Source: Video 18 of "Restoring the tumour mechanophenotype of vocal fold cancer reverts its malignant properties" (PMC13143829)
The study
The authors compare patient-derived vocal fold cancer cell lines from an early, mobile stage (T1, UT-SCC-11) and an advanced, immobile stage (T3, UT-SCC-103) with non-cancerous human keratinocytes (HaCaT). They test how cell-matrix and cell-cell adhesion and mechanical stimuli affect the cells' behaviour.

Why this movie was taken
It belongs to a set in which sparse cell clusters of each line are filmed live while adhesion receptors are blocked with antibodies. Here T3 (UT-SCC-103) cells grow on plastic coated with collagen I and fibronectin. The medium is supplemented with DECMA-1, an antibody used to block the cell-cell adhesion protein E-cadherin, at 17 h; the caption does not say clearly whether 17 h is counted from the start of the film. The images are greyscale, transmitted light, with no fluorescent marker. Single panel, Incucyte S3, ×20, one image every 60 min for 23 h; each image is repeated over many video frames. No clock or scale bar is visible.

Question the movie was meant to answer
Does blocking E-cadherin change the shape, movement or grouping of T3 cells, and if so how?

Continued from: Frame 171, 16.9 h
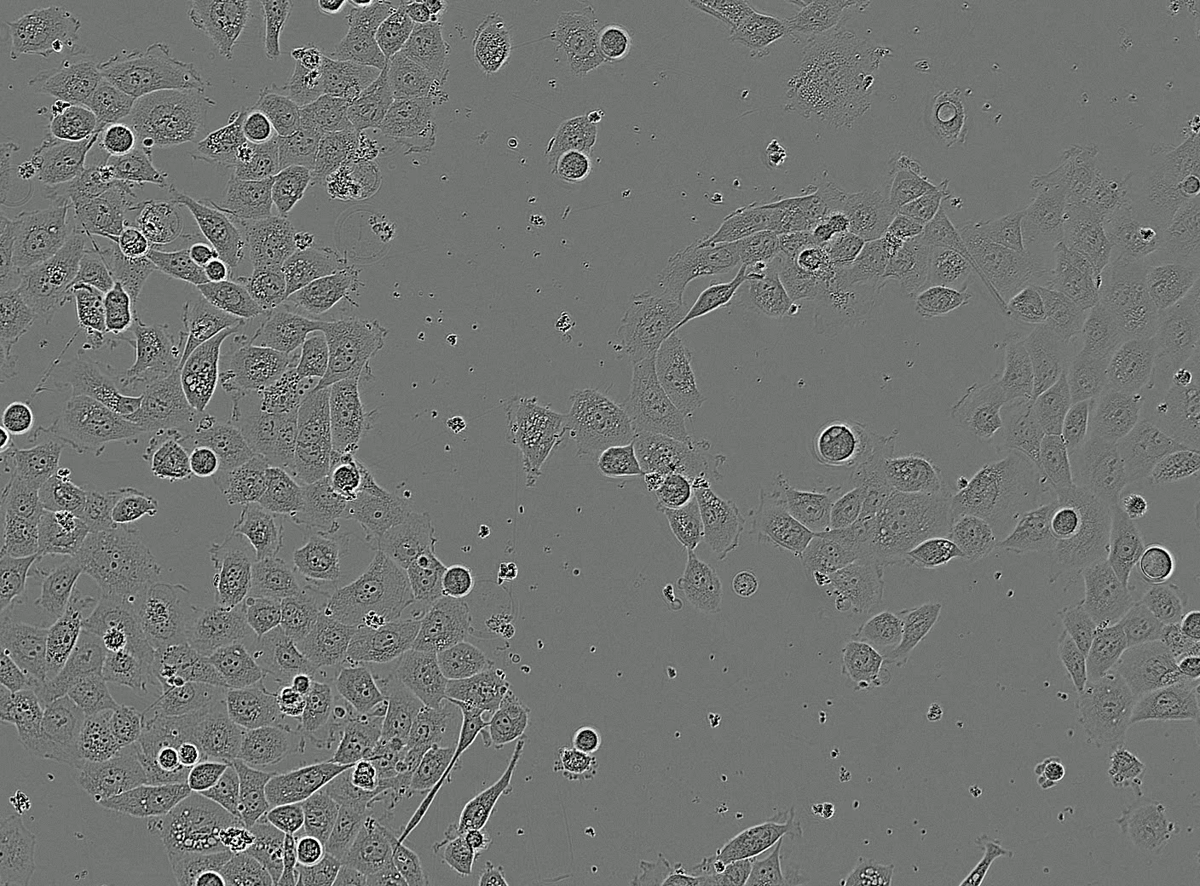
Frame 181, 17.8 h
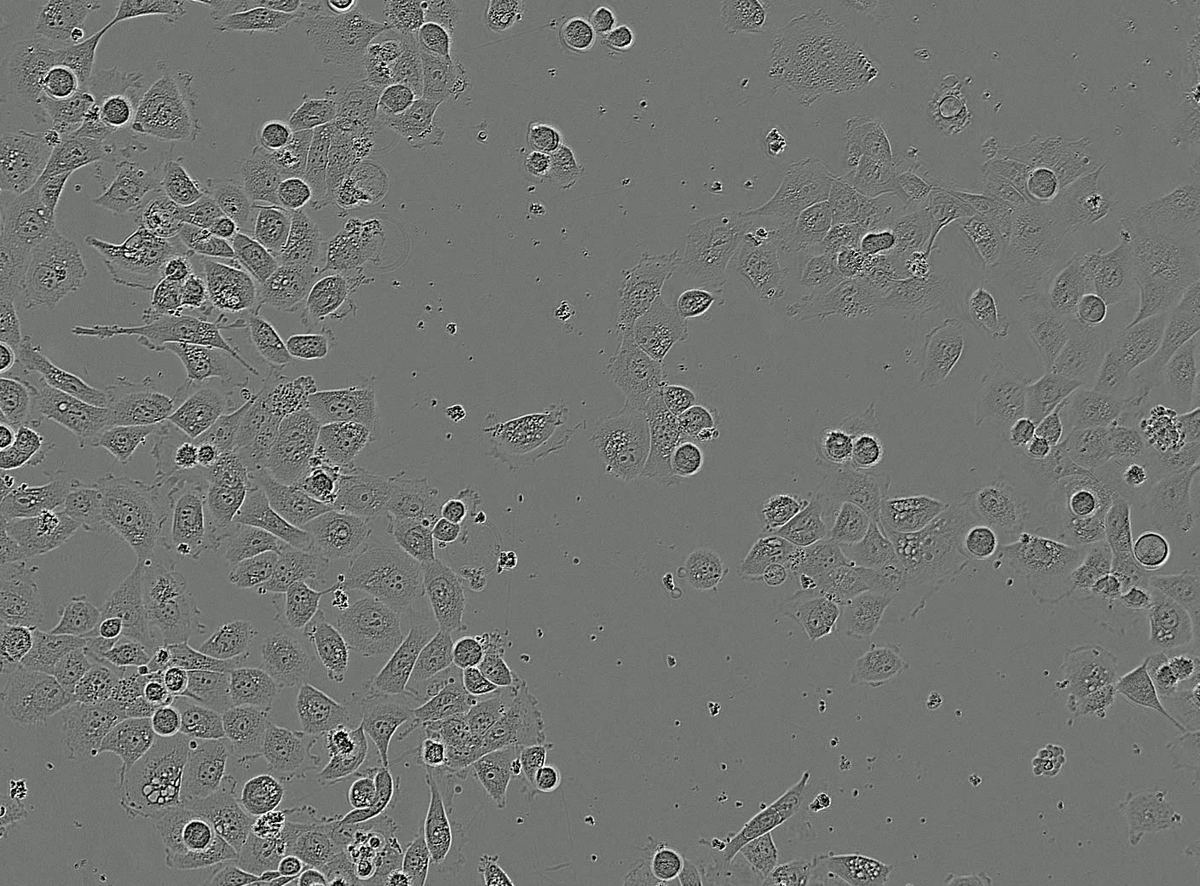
The T3 cells are still loosely joined an hour on, and this now looks less like simple tearing than like continual reshuffling of weak contacts. In the lower sheet, cells have crawled into the large gap and partly divided it, one pair linked across it by a narrow tether. Meanwhile clefts open between individual cells nearby, many now angular or spindle-shaped, and the upper sheet opens a new space crossed by long cells. Integrin-treated T3 cells in a companion film keep close borders over these hours, so this cell-by-cell loosening fits E-cadherin blockade better than handling, though the integrin antibodies could alter tension themselves.

Separation is still reversible. The trailing end of the central chain contracts, leaving its last cell alone and rounder, whereas most of the small group that left the island seems to have rejoined its lower edge, though hourly images leave identities uncertain. Weak adhesion therefore probably persists through other cadherins, desmosomes or unblocked E-cadherin. Broad lamellae show continued matrix grip. The large rounded cell above the island is now a pair, so division continues.

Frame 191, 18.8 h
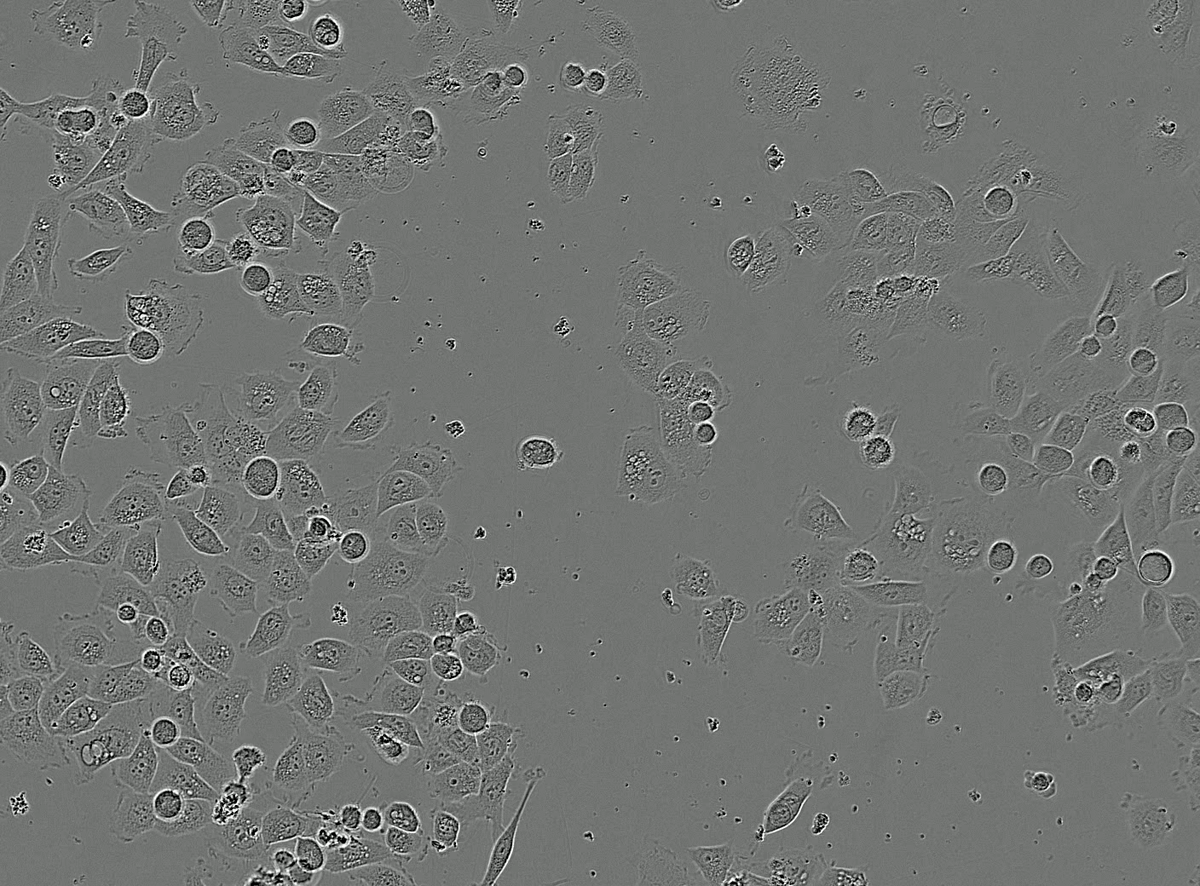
The T3 cells lose more of their shared borders this hour, while their grip on the matrix remains strong. The space in the upper sheet becomes a broad channel between the large sheet's upper and lower parts, because the long cells that crossed it have moved off or rounded. The older gap in the lower sheet is mostly taken up by loosely spaced cells, its tether gone and narrow clefts left between them. Cells along the channel sit singly or in small groups. One spreads a wide fan lamella into it beside a rounded neighbour. Their protrusions suggest that integrin traction continues while junctions, probably weakened by E-cadherin blockade, carry less tension. The central island's lower cells also part along new clefts.

Loosening isn't uniform. The sheet on the island's far side and many small groups stay joined. Above the central chain, an isolated rounded trio has become about four flat, tightly abutting cells, probably by division and respreading. Their contact implies residual adhesion. Rounding of the formerly spread lone cell beside the chain could be mitosis or detachment.

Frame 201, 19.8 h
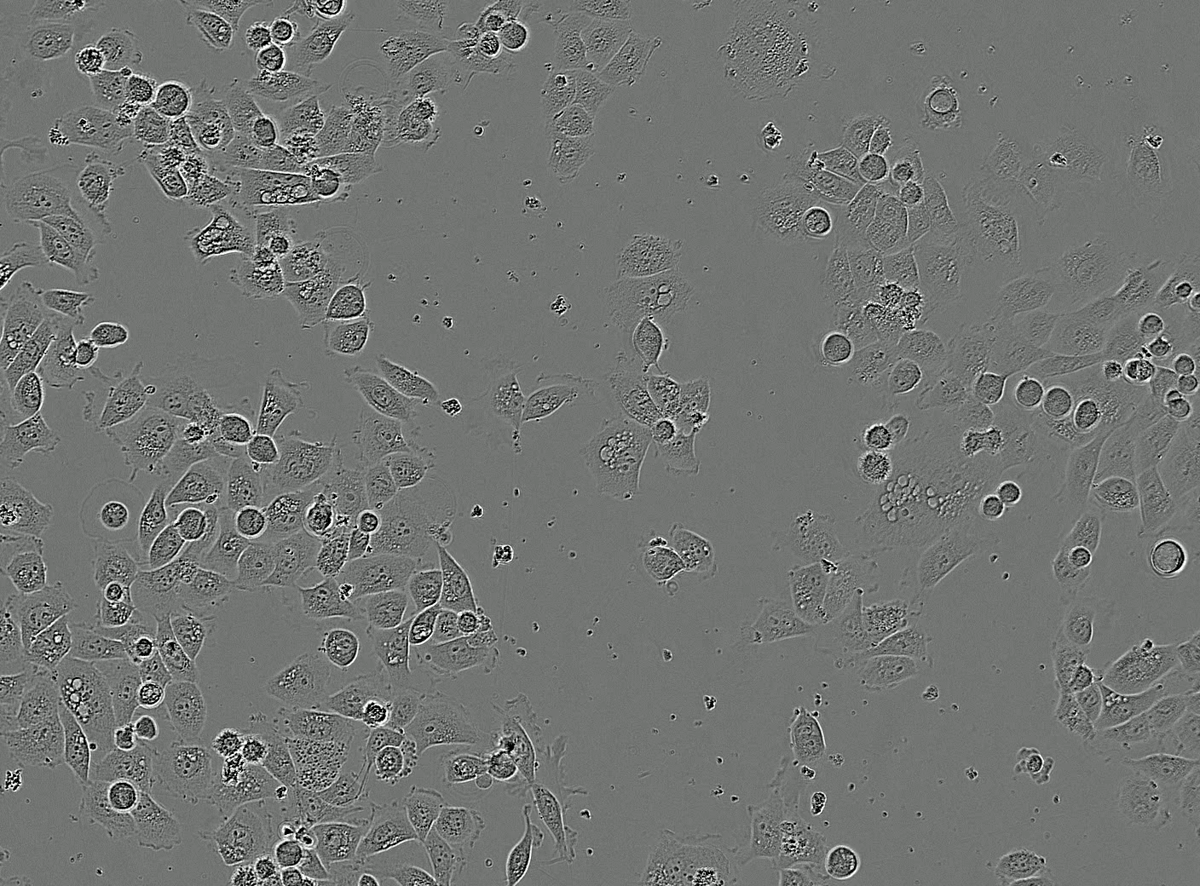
The T3 cells are regrouping locally without restoring one sheet, so some adhesion can still be rebuilt while links between groups fail. The channel between the large sheet's upper and lower parts widens: the fan-shaped cell and its rounded neighbour have left the middle, and no cell now crosses it. A second, smaller opening appears within the lower sheet. Yet along the channel's upper side, cells once separated by clefts pack into a band with close borders. The central island now also touches the far-side sheet through flattened cells. Contraction, crawling and new contacts probably all contribute, through residual E-cadherin, other cadherins or desmosomes. This regrouping weakens the case for complete blockade and leaves partial recovery from handling possible.

Division also supplies contacts. The lone rounded cell beside the chain is replaced by two spread, touching cells, so its rounding was probably mitosis rather than detachment. A contracted cell at the gap's edge likewise gives way to an abutting pair, now against the upper group. Broad lamellae show that integrin grip persists.

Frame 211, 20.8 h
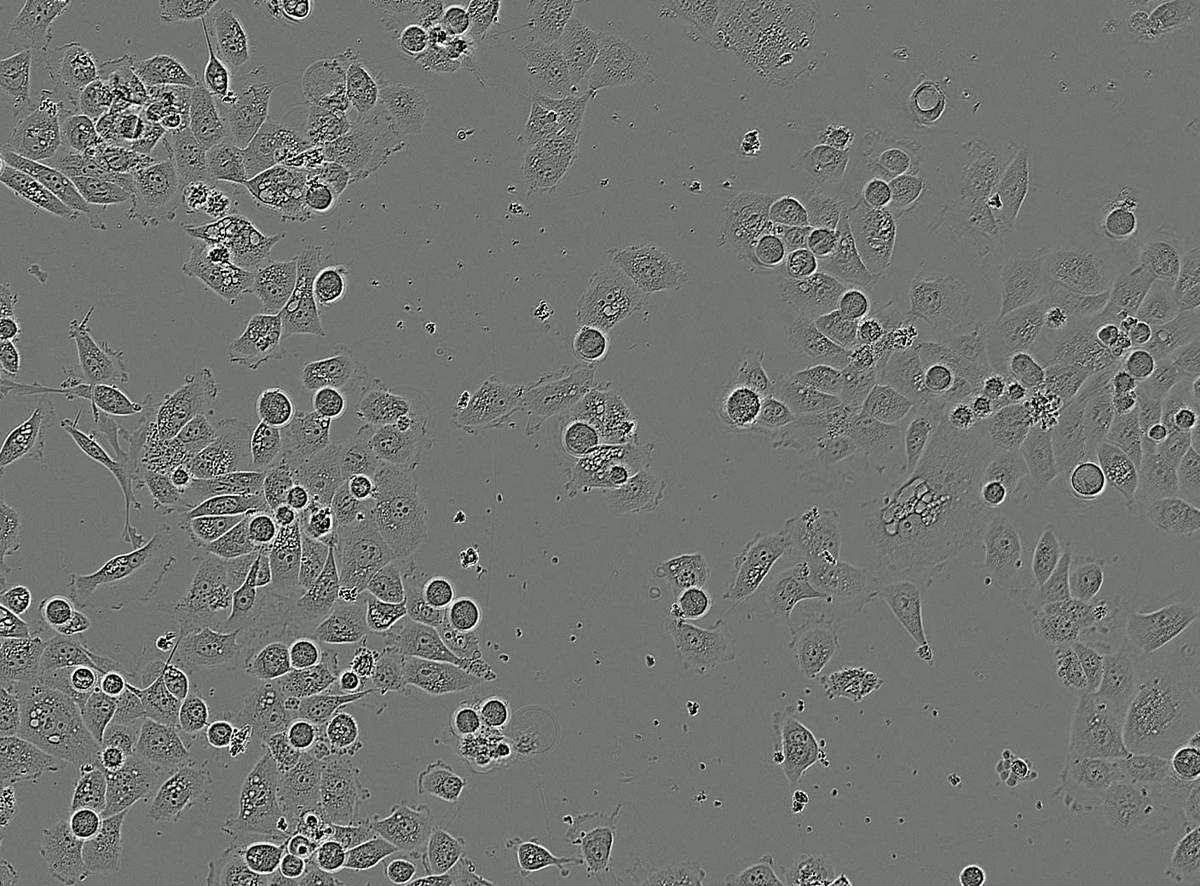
The T3 cells now narrow one opening while another spreads, so weakened contacts still look dynamic rather than permanently lost. Cells have crawled into part of the lower sheet's opening. The channel between the large sheet's upper and lower parts closes in only on the side facing the central island, where the two groups come near without clearly joining. Nearby, long cells converge on a rounded cluster like a rosette, suggesting that pulling is still shared there.

On its other side the channel stays open and spreads into a broad space beside the lower sheet. Spindle cells with long, thin processes line it, and one cell spreads a wide lamella while contacting few neighbours. The central island's lower cells also draw apart, one trailing a narrow tail. Integrin traction against junctions weakened by E-cadherin blockade would explain both patterns, though ordinary migration contributes and there is no matched control antibody here.

The chain's cluster joins the nearby new pair, showing residual adhesion. At the lower sheet's edge, rounded cells beside a vesiculated body and a thin balloon-like membrane suggest local death, which could also break contacts.

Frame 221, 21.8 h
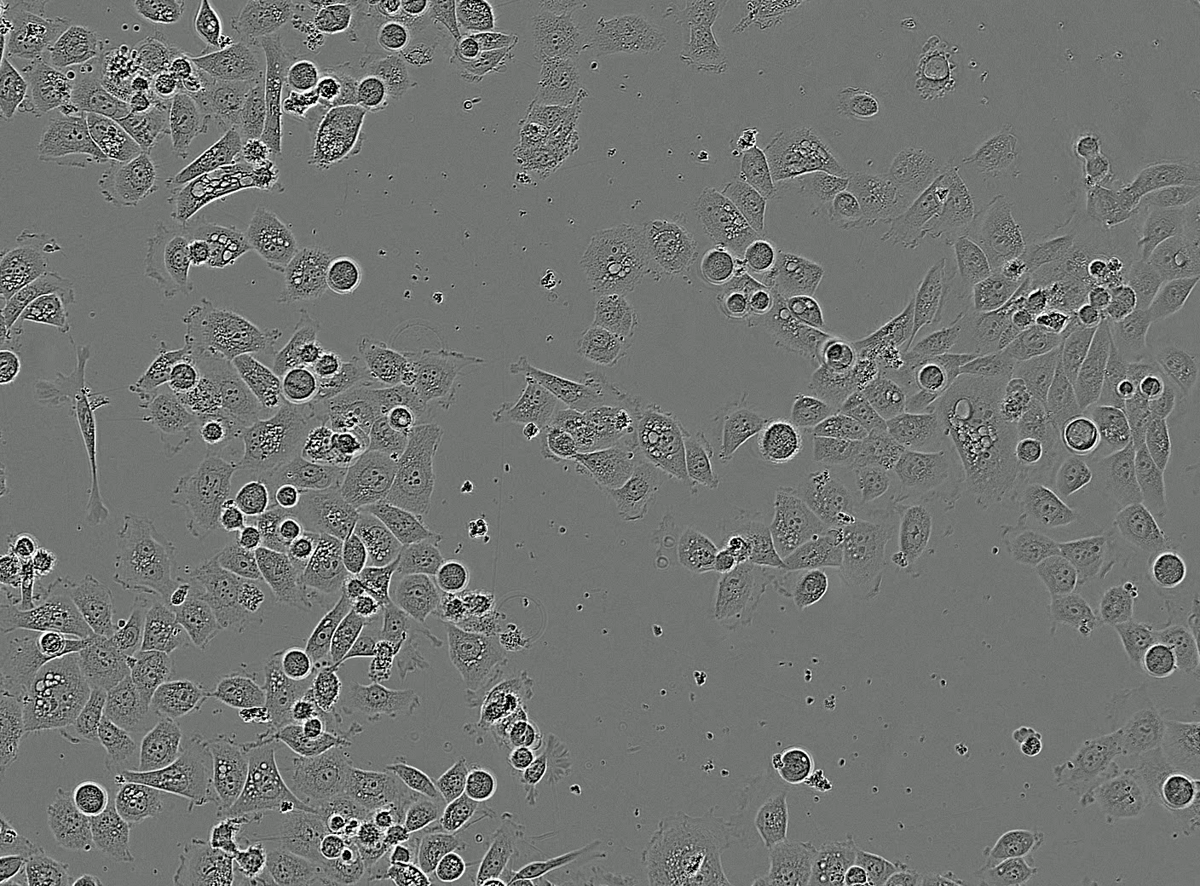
The T3 cells are still regrouping piecemeal, gathering in some places while staying apart in others. The channel between the large sheet's upper and lower parts remains open, its near-contacts unjoined, though a broad flat cell spreads into it. Cells below it are mostly polygonal with close borders. The rosette loosens: its long converging cells give way to broad, separate ones beside the rounded cluster, so any shared pulling there was brief.

Around the central island the balance tips toward contact. Its scattered lower cells and a nearby small group now form one cluster, while the large vacuolated cell draws in its wide lamella and becomes more closely bordered by neighbours. A lone rounded cell below the spread pair is replaced by two small, touching cells, probably daughters.

Rounded cells are now about twice as numerous as at 15.9 h, and more cells carry vacuoles. Division, death or weaker attachment could explain the rounding, and sharper contrast may exaggerate it; it also rises in integrin-treated T3 cells, so it isn't specific to E-cadherin. A thin spindle cell stays alone in the outer space. Blockade is probably incomplete or compensated by other cadherins or desmosomes.

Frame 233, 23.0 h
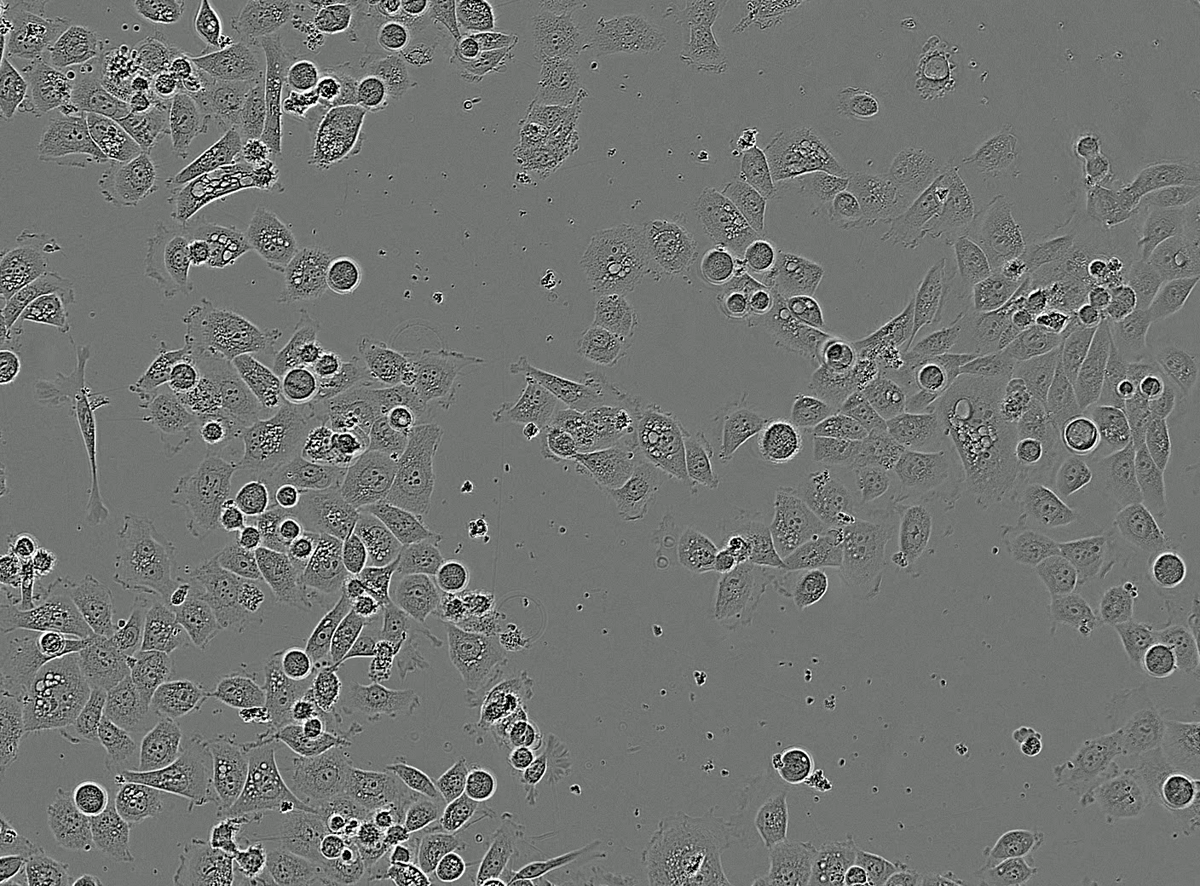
The T3 cells show no change over this interval. Even ruffles, vesicles and loose debris, which living cells and medium should shift within an hour, stay exactly in place, so this is the last image held on screen rather than a pause in migration. It can't show whether contacts are stabilising.

If that held image is the 23 h exposure, counting back at one image per hour puts the first torn sheets at about 17 h, as the caption gives for DECMA-1.

The film thus ends with the cells in loose, gapped groups, with a few near-solitary spindle cells but many close borders and broad lamellae. This lies between two companion films: T1 cells given DECMA-1 end largely as separate cells, while T3 cells given integrin antibodies end in a closely bordered sheet. Probably E-cadherin blockade weakens T3 cohesion without abolishing it, leaving integrin grip intact, and T3 cells may have more backup adhesion than T1 cells. Without a mock-treated or control-antibody film of such islands, a handling effect isn't excluded.

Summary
The T3 carcinoma cells balance integrin traction on collagen I and fibronectin against cell-cell adhesion, which normally lets neighbours share actomyosin tension. Until about 14.9 h, probably without antibody, adhesion kept pace with traction. Contacts broke and re-formed, the central island's gap closed by 5 h, the large sheet, lower island and small cluster were continuous by 10.9 h, and solitary cells joined sheets. Divisions and local deaths left sheets largely intact.

Between 14.9 and 15.9 h, at the 17th image, the cells narrowed and gaps opened as debris, probably brought with the DECMA-1 medium, landed on the matrix. By 16.9 h the openings had merged and margins were irregular, suggesting that less tension passed between cells. From 17.8 to 21.8 h, gaps in the lower sheet opened and refilled, a channel parted the large sheet and stayed open, and clusters regrouped around the central island. Broad lamellae showed persistent matrix grip, and cells kept dividing. Rounded cells about doubled between 15.9 and 21.8 h. The film ends with gapped groups, few near-solitary cells and many close borders; the last image is held.

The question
Partly answered. After the 17th image, T3 cells became more angular or spindle-shaped, lost continuous borders and formed smaller, shifting groups, but did not disperse fully. Compare the cohesive sheets at 13.9 h with the gapped ones at 16.9 h, and the regrouped clusters at 19.8 and 21.8 h. Companion films narrow the cause. T3 cells given integrin antibodies also contract and open gaps at the same image, so those alone aren't specific to E-cadherin; but they keep close borders and end as a sheet, whereas here individual cells part. T1 cells given DECMA-1 separate more completely. DECMA-1 therefore probably weakened T3 junctions without abolishing them. Cells moved throughout; without tracking, a speed change can't be claimed. No mock-treated or control-antibody film of T3 islands was available, so handling effects aren't fully separated from blockade, nor recovery from incomplete blockade.

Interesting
1. Contacts re-form after the break, as when a chain cluster joins a new pair at 20.8 h, while T1 cells given DECMA-1 end mostly separate. T3 cells may have backup adhesion, or blockade may be less complete. Confidence is high for the regrouping, low for its cause. Staining for P-cadherin, N-cadherin and desmogleins, combined with knockdown and an E-cadherin knockout, would test this.

2. Several contracted or rounded cells are followed by touching pairs, before and after the break. Division may therefore rebuild clusters under weak adhesion. I am fairly sure of the divisions, less sure that they matter; the late rise in rounded cells, also seen with integrin antibodies, may be partly death or poor attachment. Nuclear-labelled lineage tracking at 5 min intervals, with and without mitotic arrest, would measure their contribution.

3. Very large, flat cells with vacuoles stand out from about 18.8 h, and more cells carry vacuoles by 21.8 h. Vacuolated T3 cells are present from the start of this film and in the control-IgG monolayer, so the antibody didn't create the type, though it or handling may add to it. They could be polyploid, fused or stressed. Confidence is high for their size, low for its origin. DNA and membrane labelling, mixed-colour cultures and traction force microscopy would distinguish these.

